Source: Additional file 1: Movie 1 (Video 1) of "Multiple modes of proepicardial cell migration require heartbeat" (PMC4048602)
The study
The authors examine how the epicardium, the outermost layer of the heart, forms in zebrafish. It comes from a cluster of progenitor cells, the proepicardium (PE), which earlier work placed on the pericardial wall next to the atrioventricular junction. They use live imaging, histology, confocal microscopy and heart culture.

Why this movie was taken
It is part of the basic description of normal PE development. It shows a live larva at 72 hours post fertilization, in lateral view with anterior to the left, as a single panel. No treatment is stated; the default strain is AB wild type. Live larvae were held in 3% methylcellulose and imaged on an inverted microscope with a CCD camera. The image is greyscale transmitted light, with no fluorescent marker. The frames carry no clock, scale bar or labels; frame interval and scale are not given.

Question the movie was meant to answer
In a living larva, where are the PE cells relative to the ventricle and the pericardial wall, and what happens to them as the heart moves?

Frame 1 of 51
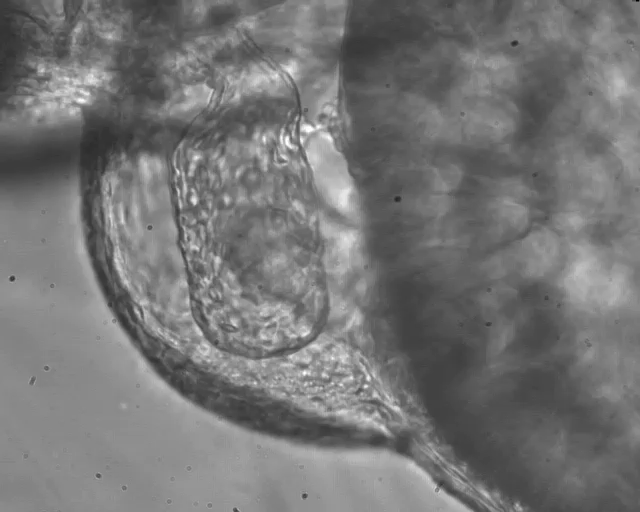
The heart of this 72 hpf larva beats inside the pericardial cavity, a fluid-filled space between the thin body wall in front and below and the yolk behind. The atrium passes blood through the atrioventricular (AV) canal to the ventricle, which ejects it into the outflow tract. At this stage the ventricle is mainly myocardium lined by endocardium, with at most scattered epicardial cells on its surface. The rest of that covering must come from proepicardial (PE) cells. In other zebrafish work these round up from the dorsal pericardium, mostly near the AV canal (PMC6633599). Most are then released and carried by pericardial fluid, with a small arterial-pole pool transferring by direct contact (PMC4050495). The question is whether this beat brings wall and ventricle together or moves the cells in between.

Here the ventricle is a long, broad sac with a smooth, thin outline, narrowing dorsally toward the outflow tract. It looks well filled, probably in or near diastole, though one frame cannot fix the phase. A clear pocket of fluid separates its posterior face from the yolk-side wall. At the dorsal end of this pocket, where the gap narrows, sits a small knot of rounded, refractile cells, the best candidates for PE. Without a marker their identity rests on position and shape, and whether they bridge to the ventricle is unresolved. The atrium is not clearly in focus; a rounded, dark-edged shape overlapping the lower ventricle, and a soft dark band across the pocket, may be parts of it at another depth.

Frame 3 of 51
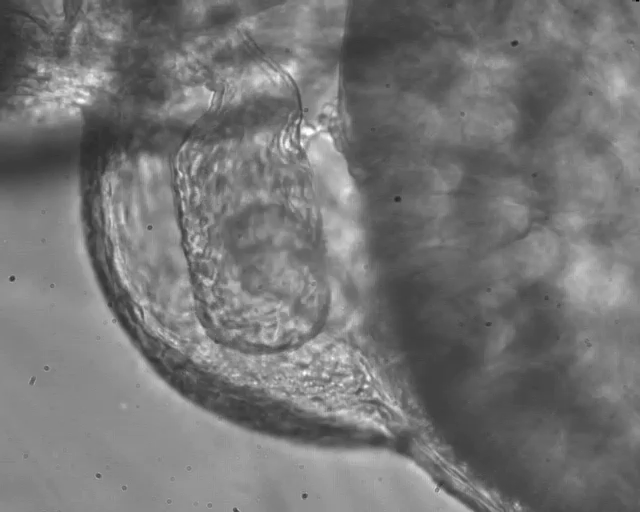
The ventricle is probably entering systole: its apex draws slightly dorsally, and the anterior wall moves inward along its length while the dorsal neck stays nearly fixed. Shortening myocardium would squeeze blood toward the outflow tract, and the blurred, elongated profiles in the dorsal part of the chamber could be blood cells moving faster, although direction cannot be read from the streaks. The change is small, so this looks like the start of contraction rather than peak ejection, and it supports the earlier reading of a filled ventricle.

Behind the ventricle, the soft dark band that had closed off the lower end of the fluid pocket fades and shifts dorsally, up the pocket. Its movement with the onset of contraction suggests out-of-focus atrial or AV wall carried by the beat, but its identity is uncertain. The candidate PE cells do not move and stay at the narrow dorsal end of the gap, close to the ventricle. So far they behave as wall-anchored cells; none is seen detaching or transferring to the myocardium.

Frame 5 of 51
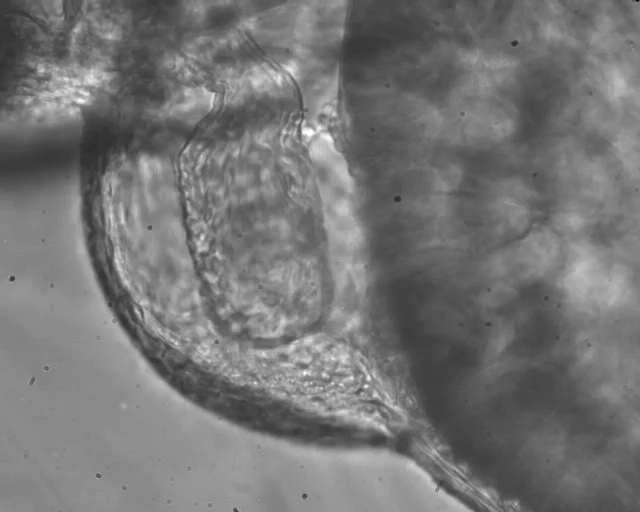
The ventricle contracts faster, which strengthens the earlier reading of systole. Its apex draws further dorsally at about twice the previous rate, the whole anterior wall moves inward and the wall around the apex looks thicker, as expected when cardiomyocytes shorten around a shrinking lumen. The motion is uneven: the dorsal neck is nearly still, and the posterior wall shifts slightly toward the yolk-side wall instead of inward. The whole chamber is therefore probably tilting on its dorsal attachment as it squeezes. A rounded, dark-edged shape overlapping the ventricle loses definition; it could be the lumen and its blood changing shape, or part of the atrium lying out of focus behind.

The fluid pocket behind the ventricle stays open, though slightly narrower midway down. The soft dark band within it keeps moving dorsally and breaks up into two patches, favouring out-of-focus tissue displaced by the beat. At the pocket's dorsal end the candidate PE cells hold their position while the ventricle moves beside them. Contraction has so far changed the spacing of wall and myocardium only slightly, and no cell is seen detaching or crossing.

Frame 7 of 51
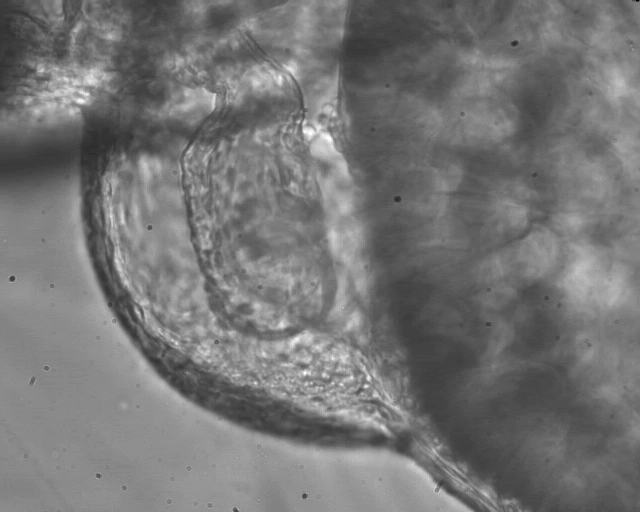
The ventricle is still in systole, and its myocardium keeps shortening at a steady pace: the apex rises further dorsally by the same amount as in the last interval and the anterior wall continues inward along its length. A granular band inside the anterior outline becomes broader and clearer, which fits cardiomyocytes thickening as they shorten and the lumen narrowing, although a shift of the wall through focus could add to this. The lower posterior wall again moves slightly toward the yolk side, supporting the earlier idea that the chamber swings on its dorsal attachment while it squeezes.

That swing narrows the lower fluid pocket slightly without closing it. The dark out-of-focus patch rises again and now lies across the upper pocket, so the clear fluid dorsal to it stands out as a rounded, bright lobe; this is better explained by fluid framed by moving tissue than by a protruding cell. Above the lobe, the small knot of candidate PE cells stays in place, and a smaller refractile, rounded profile sits between it and the ventricular neck. That profile could be a cell spanning the narrow gap. No cell visibly detaches or transfers.

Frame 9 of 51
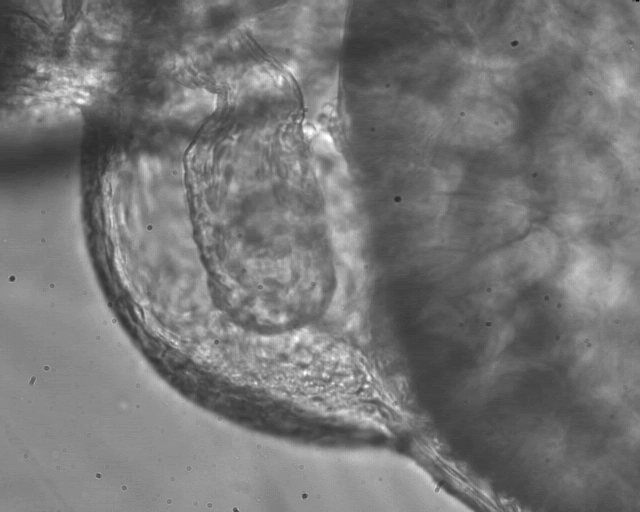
Ventricular systole continues as gradual shortening with no visible sign of relaxation. The apex rises again and becomes rounder, and the anterior wall moves inward a little, while the dorsal neck stays almost fixed. The inner texture behind the anterior wall now shows more distinct elongated dark profiles. These probably reflect cardiomyocytes thickening and wall folds crowding a shrinking lumen, perhaps including early trabeculae, although the chamber moving through focus could also reveal them.

The lower posterior bulge is carried dorsally with the apex and no longer advances clearly toward the yolk, so longitudinal shortening now accounts for more of the motion than swinging. A fluid gap therefore persists.

The candidate PE cells remain at the dorsal end of this gap. The bright lobe of fluid below them narrows as the dark out-of-focus patch settles across the upper pocket, so its change of shape comes from tissue moving around it rather than from a PE cell. The smaller rounded profile between the knot and the neck keeps its place and gains a clear curved edge, as a rounded cell would. No cell visibly detaches or transfers.

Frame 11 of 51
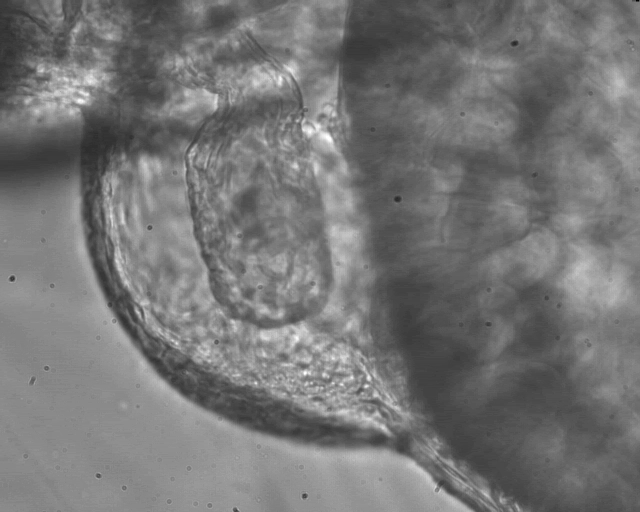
Systole goes on, and the ventricle now narrows from its posterior side too. The apex keeps drawing dorsally, and the lower posterior wall, which earlier swung toward the yolk, starts to pull inward, while the anterior wall, which has done most of the narrowing so far, only edges in low down. Contraction drawing in both sides is what reduces lumen volume and should drive blood toward the outflow tract, although the flow itself cannot be followed here. Fine lengthwise lines sharpen just below the nearly fixed dorsal neck. They are probably folds in the shortening wall, or cardiomyocyte borders coming into focus. Dark patches shift inside the chamber, perhaps blood crowded into a smaller lumen or overlapping wall.

As the posterior wall withdraws, the lower fluid pocket widens slightly, so this part of the beat begins to move myocardium away from the yolk-side wall. The candidate PE cells keep their place near the dorsal neck, where the ventricle moves least and the gap stays narrow. The rounded profile between them and the neck persists, without visible detachment or transfer.

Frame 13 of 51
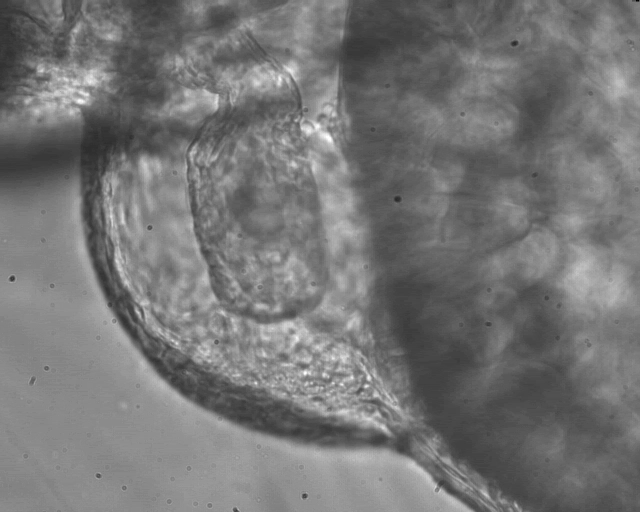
The ventricle is still in systole: the apex keeps rising and the posterior wall now draws inward along much of its length, while the anterior wall barely shifts. With the dorsal neck almost fixed, this further shrinks the chamber's profile, as expected if ejection continues. Inside the anterior wall, the granular band broadens and rounded, cell-sized profiles come into view, probably cardiomyocytes bulging inward as they shorten, though focus may contribute. A smoother oval area in the middle may be the remaining lumen.

The retreating posterior wall widens the fluid pocket again, strengthening the view that late contraction separates myocardium from the yolk-side wall. The pocket's lower end turns greyer, perhaps because out-of-focus atrial wall is returning there, but this is uncertain.

The candidate PE cells stay fixed. The rounded profile beside them hardly moves either, but neither does the neck it touches, so this interval does not show which side holds it. No cell detaches.

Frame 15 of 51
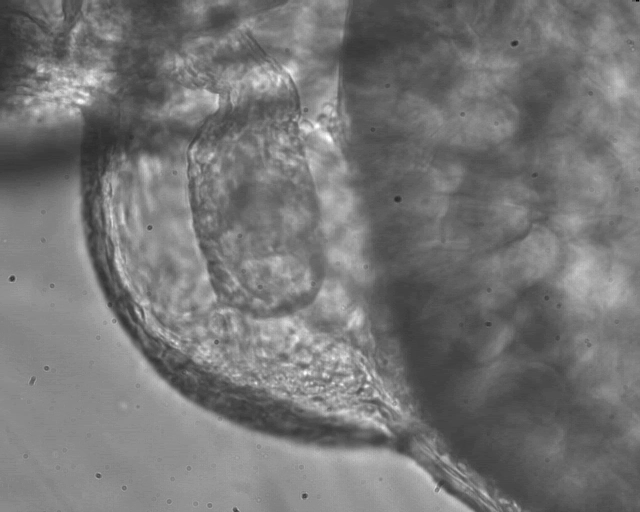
The ventricle is still in systole, with shortening and narrowing now continuing together: the apex rises a little further, the posterior wall draws inward as far up as the neck, and the anterior wall hardly moves. Near the apex, a clear oval area gains a sharp edge, bordered by a thicker, darker wall. This is probably residual lumen enclosed by thickened myocardium, although the moving chamber could also be bringing this boundary into focus. The smoother oval seen earlier in mid-chamber has lost its outline, so my suggestion that it marked the remaining lumen is now weaker; shifting blood or overlapping wall could explain it.

As the posterior wall withdraws, the fluid pocket widens slightly again. The candidate PE cells nearest the yolk-side wall stay in place, while the bright rounded profile touching the neck changes shape slightly as the neck shifts. It may be a cell deformed by contact with the ventricle, or only altered refraction; no transfer is visible.

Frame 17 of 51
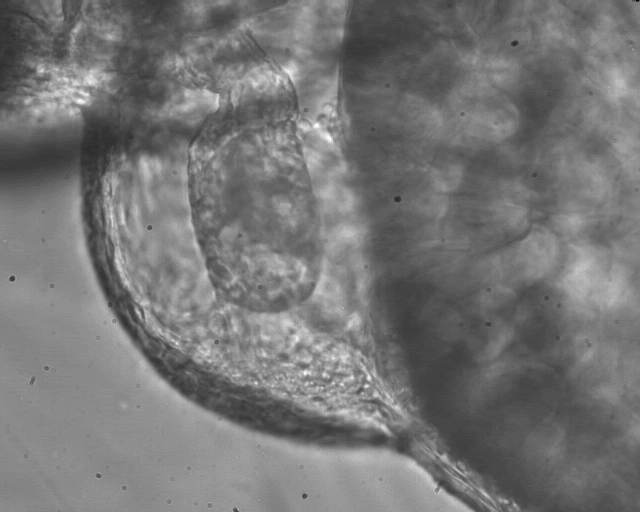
The ventricle is still contracting, but the motion is now small: the posterior wall draws in slightly, most clearly along its lower half, the apex rises a little and the anterior wall is nearly still. Systole may therefore be nearing its end, although there is no sign of relaxation yet. Around the apex, the clear oval loses its sharp border and fills with rounded, cell-sized profiles, with one dark-edged oval standing out at the lower anterior wall. These are probably cardiomyocytes packed together and bulging as they shorten, seen as the wall moves through focus. My reading of the oval as residual lumen behind thickened myocardium is therefore weaker.

The fluid pocket widens slightly again. The candidate PE cells on the yolk-side wall stay put, while the bright rounded profile still abuts the neck as the neck shifts slightly away from that wall. This would fit a protruding cell touching both sides, but adhesion cannot be told from optical overlap, and no cell transfers.

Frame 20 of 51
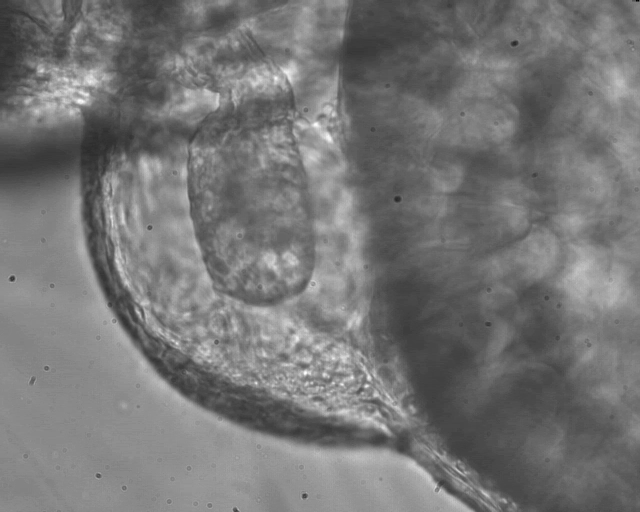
The ventricle is still in systole, and the slowdown is gradual rather than a stop: the apex goes on rising at nearly the same rate and the posterior wall keeps drawing inward, most along its lower half, while the anterior wall stays almost still. No part of the chamber is yet re-expanding. The dark-edged oval at the lower anterior wall persists and rises slightly with the apex. A feature carried by the wall is more likely a cardiomyocyte or wall fold than passing blood. Two bright patches near the apex become more distinct, perhaps small lumen spaces between thickened wall, though focus could also explain them.

The neck now moves clearly away from the yolk-side wall, while the candidate PE cells do not move. The rounded profile between them travels with the neck and flattens, yet its other end still meets the knot. This co-movement makes chance overlap with something stationary unlikely and suggests deformable tissue attached on the heart side. It could be a bridging PE cell, or the pericardial lining where it reaches the heart; no cell transfers.

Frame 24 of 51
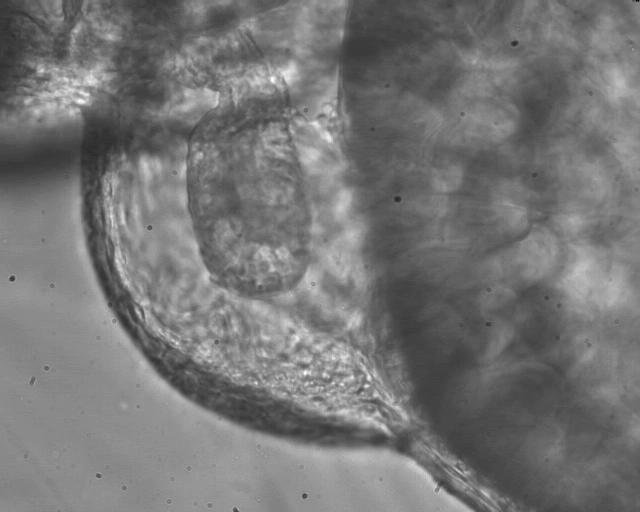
The ventricle is still contracting, more slowly: its apex rises and the posterior wall draws in by similar amounts, while the anterior wall stays nearly still, so the chamber loses length and width together. Short transverse lines sharpen inside the upper posterior wall, as expected if endocardium and inner myocardium buckle when the chamber shortens. They could also be early trabecular ridges, which begin forming around this age in zebrafish, or structures moving into focus. The bright patches near the apex rise with it and draw closer together, supporting spaces between wall folds rather than passing blood.

The neck moves further from the yolk-side wall, while the candidate PE cells stay on that wall. The rounded profile between them is drawn out into a thinner band that still reaches from knot to neck, as compliant tissue under stretch would do. Whether this is a PE cell or the lining at the dorsal end of the pericardial cavity cannot be told. No cell detaches or crosses.

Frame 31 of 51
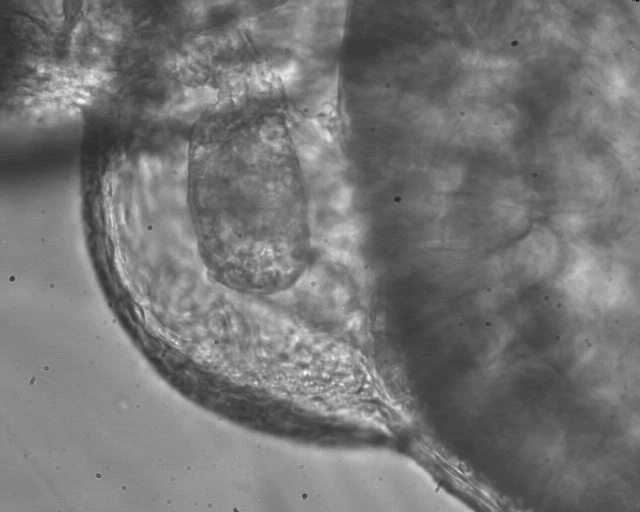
A small, dark, out-of-focus body crosses the lower fluid pocket and rises toward the ventricle. By the end of the interval it abuts or overlaps the lower posterior wall, where its approach slows. It could be a free cell or small cluster carried by pericardial fluid drawn in behind the shrinking ventricle, the route by which most PE cells are reported to reach the zebrafish heart (PMC4050495). It could equally be the edge of the beating atrium swinging in at another depth, and neither its origin nor attachment is shown.

The ventricle remains in systole, but shortening has nearly stopped: the apex barely rises, and the posterior wall and neck draw in only slightly. The transverse lines in that wall fade and a rounded profile stands out, so they were probably transient folds or focal detail rather than stable trabecular ridges.

The candidate PE cells keep their place, and what linked them to the neck is now a thin line. It forms the dorsal edge of the fluid pocket, with smoother, darker tissue above and fluid below. That favours a sheet seen edge-on, such as dorsal pericardial lining stretched to the heart, at least as much as a free cellular strand, so a PE bridge is possible but not shown.

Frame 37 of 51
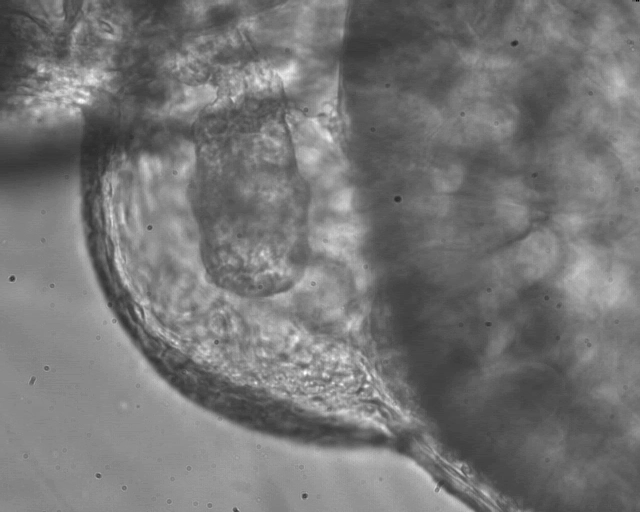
The ventricle stops shortening and changes shape, with one part yielding while another still squeezes. The walls just below the neck draw in, mostly on the anterior side, and the neck darkens, as expected of thickened, contracting myocardium, while mid-chamber bulges slightly on both faces and the apex slips back a little. This probably marks the turn from systole to diastole, with the outflow end relaxing last. In zebrafish a fast ventricular conduction network is emerging at 72-96 hpf, and by 100 hpf activation runs from the outer curvature to the base (PMC2430899), so late activity near the outflow is plausible, though not measured here. Blood pushed locally into a still-contracting chamber could also cause the bulge.

The dark body stays against the lower posterior wall and now appears continuous with a curved outline arching toward the yolk, probably the out-of-focus atrium. That weakens my suggestion of a free, fluid-borne cell and favours atrial or AV-junction wall, though an attached PE cluster remains possible. A second, smaller bump midway up this wall could be an adherent cell or bulging myocardium.

The dorsal PE candidates and the thin line from them to the neck hold; no transfer is visible.

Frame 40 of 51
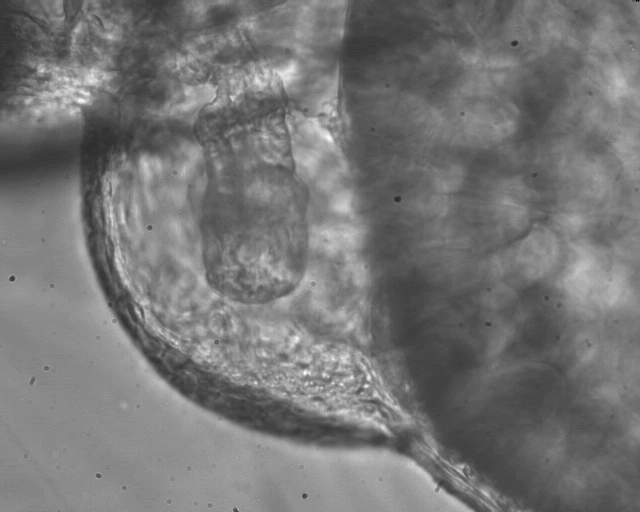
The ventricle is now relaxing from the apex while its outflow end stays contracted. The apex moves steadily away from the neck and its outline broadens smoothly, whereas the anterior wall just below the neck draws further in and sharpens into folds. A curved border crosses the chamber between the narrow and wider parts, with shoulders on both faces. This strengthens the idea that the outflow end relaxes last, although incoming blood stretching the lower chamber could produce the same shape. The midway posterior bump is part of this shoulder, so it is more likely myocardium than an adherent cell.

The dark body blends into the lower posterior wall as the curved outline behind it fades. A contracting atrium passing blood into the ventricle would explain both, making an attached PE cluster there less likely, though neither flow nor the AV canal is resolved.

The dorsal PE candidates stay beside the wall, and their strand still reaches the neck. No cell visibly transfers.

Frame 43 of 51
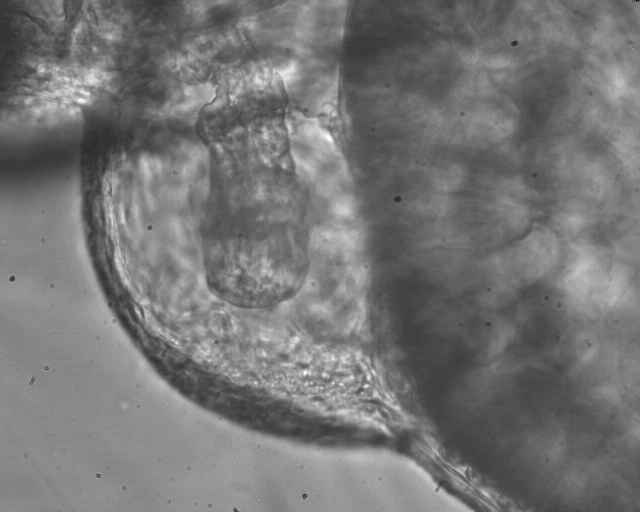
The ventricle goes on relaxing from its apex, which descends slowly and steadily, while the anterior wall below the neck is drawn in further and the narrowed stretch now reaches toward mid-chamber. Late contraction near the outflow could still explain this, but an inward movement that extends apexward is not what simple relaxation toward the outflow predicts, so my reading that the outflow end relaxes last is now less secure. Passive narrowing as the chamber lengthens, or a slight tilt, could also contribute.

Between a dark mid-chamber band and the apex, fine lengthwise lines sharpen. They probably reflect inner wall folds or early trabeculae pulled straight as the apex descends, although inflowing blood or a focus shift could look similar. The mid-chamber shoulders become fainter, as expected of moving myocardium rather than adherent cells.

The neck does not yet return toward the yolk-side wall, and the candidate PE cells stay put with the line between them unchanged. With both ends still, this interval does not test whether that line is a tether; no cell visibly crosses.

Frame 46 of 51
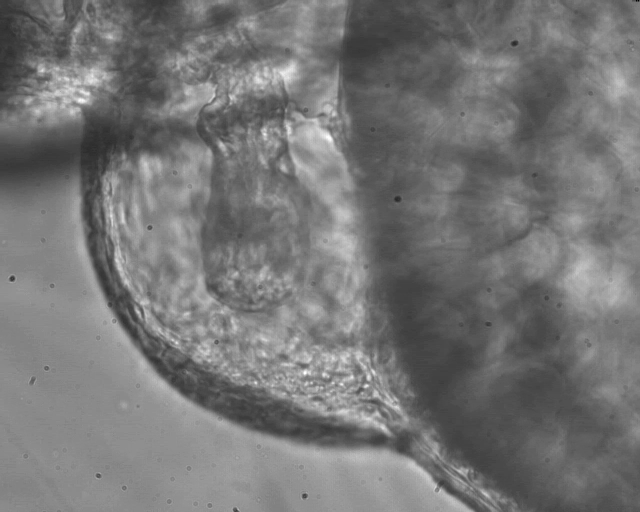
The ventricle keeps relaxing at its apical end, but slowly: the apex descends only slightly, while the wall below the neck stays drawn in and the chamber becomes pear-shaped. The anterior wall there pinches a little further, so the outflow end is still not refilling. Late contraction or passive narrowing could both explain this.

The lower posterior wall loses its sharp outline as a broad, soft-edged grey area spreads into the fluid between it and the yolk. This is probably the atrium re-expanding at another depth after emptying into the ventricle, which would fit my earlier reading of atrial contraction; the ventricular wall turning out of focus could contribute.

A small, bright, angular profile sharpens on the upper posterior wall, just below the neck. It may be a fold in the narrowed myocardium or a cell already adhering to it, but no arrival is seen. The candidate PE cells and their strand to the neck persist, with no visible transfer.

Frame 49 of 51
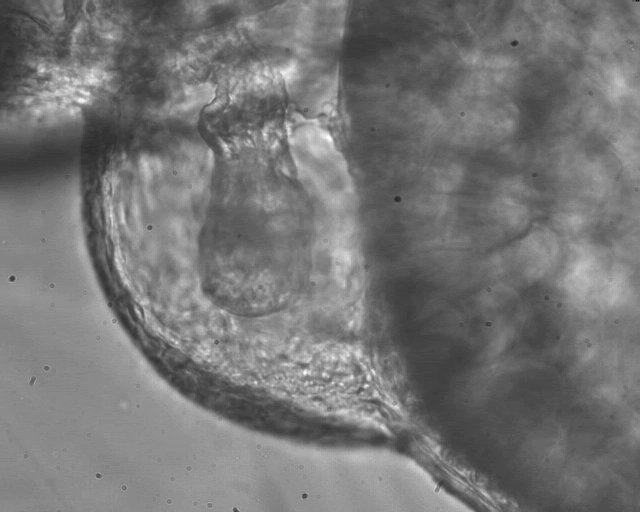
The ventricle is still filling, and its apical half now expands sideways as well as lengthening: the anterior wall bulges out, the posterior wall moves slightly toward the yolk and the apex descends a little. The coarse granular texture near the apex softens and thins, as expected if incoming blood stretches the myocardium and opens folds, although focus could contribute. Below the neck the chamber stays narrow, so filling remains uneven; late contraction there is still possible, but excitation cannot be seen.

The soft grey area between apex and yolk becomes broader and more even, which again fits an atrium re-expanding out of focus. The bright angular profile on the upper posterior wall lengthens into a streak along that wall as the chamber widens, favouring a myocardial fold over a newly attached cell.

The dorsal PE candidates stay beside the pericardial wall, and their strand still reaches the almost stationary neck. No cell is seen transferring.

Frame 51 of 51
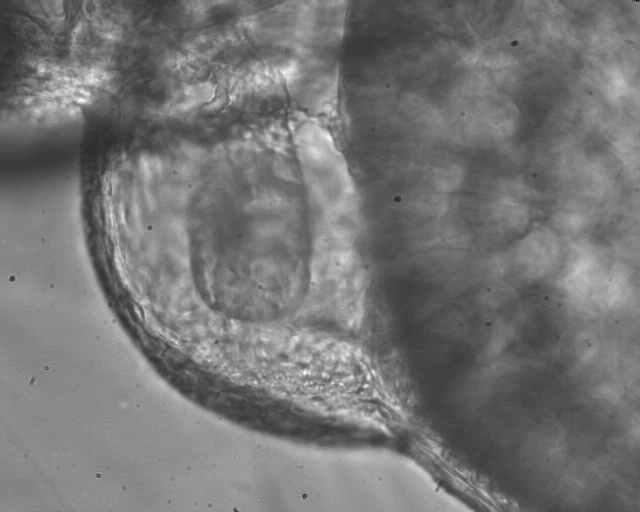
The ventricle's filling suddenly accelerates, and the part below the neck finally opens. It widens modestly at first, then the anterior constriction disappears in the last step, turning the pear shape into a broad sac while the apex descends only slightly. Blood probably spreads dorsally into myocardium that has now relaxed, which fits late relaxation near the outflow, although a late push of blood from the contracting atrium could have forced it open. The bright streak on the upper posterior wall spreads into a broad, pale wedge, as expected of an unfolding myocardial fold rather than an attached cell.

The lower posterior outline sharpens and a dark band appears between apex and yolk, while the out-of-focus patches in the fluid pocket keep moving back down toward where they lay before the beat. Such a reversible path fits atrial or other anchored tissue better than drifting cells. The ventricle is still expanding when the movie stops: the apex has regained less than half of the distance it covered in systole, so this is not a complete beat.

Filling carries the upper posterior wall and neck slightly toward the yolk side, narrowing the gap beside the candidate PE cells. Diastole therefore brings myocardium closer to these wall-anchored cells. Tissue linking them to the neck is visible, but whether it is a PE bridge or pericardial lining is unproven, and no cell transfers during this movie.

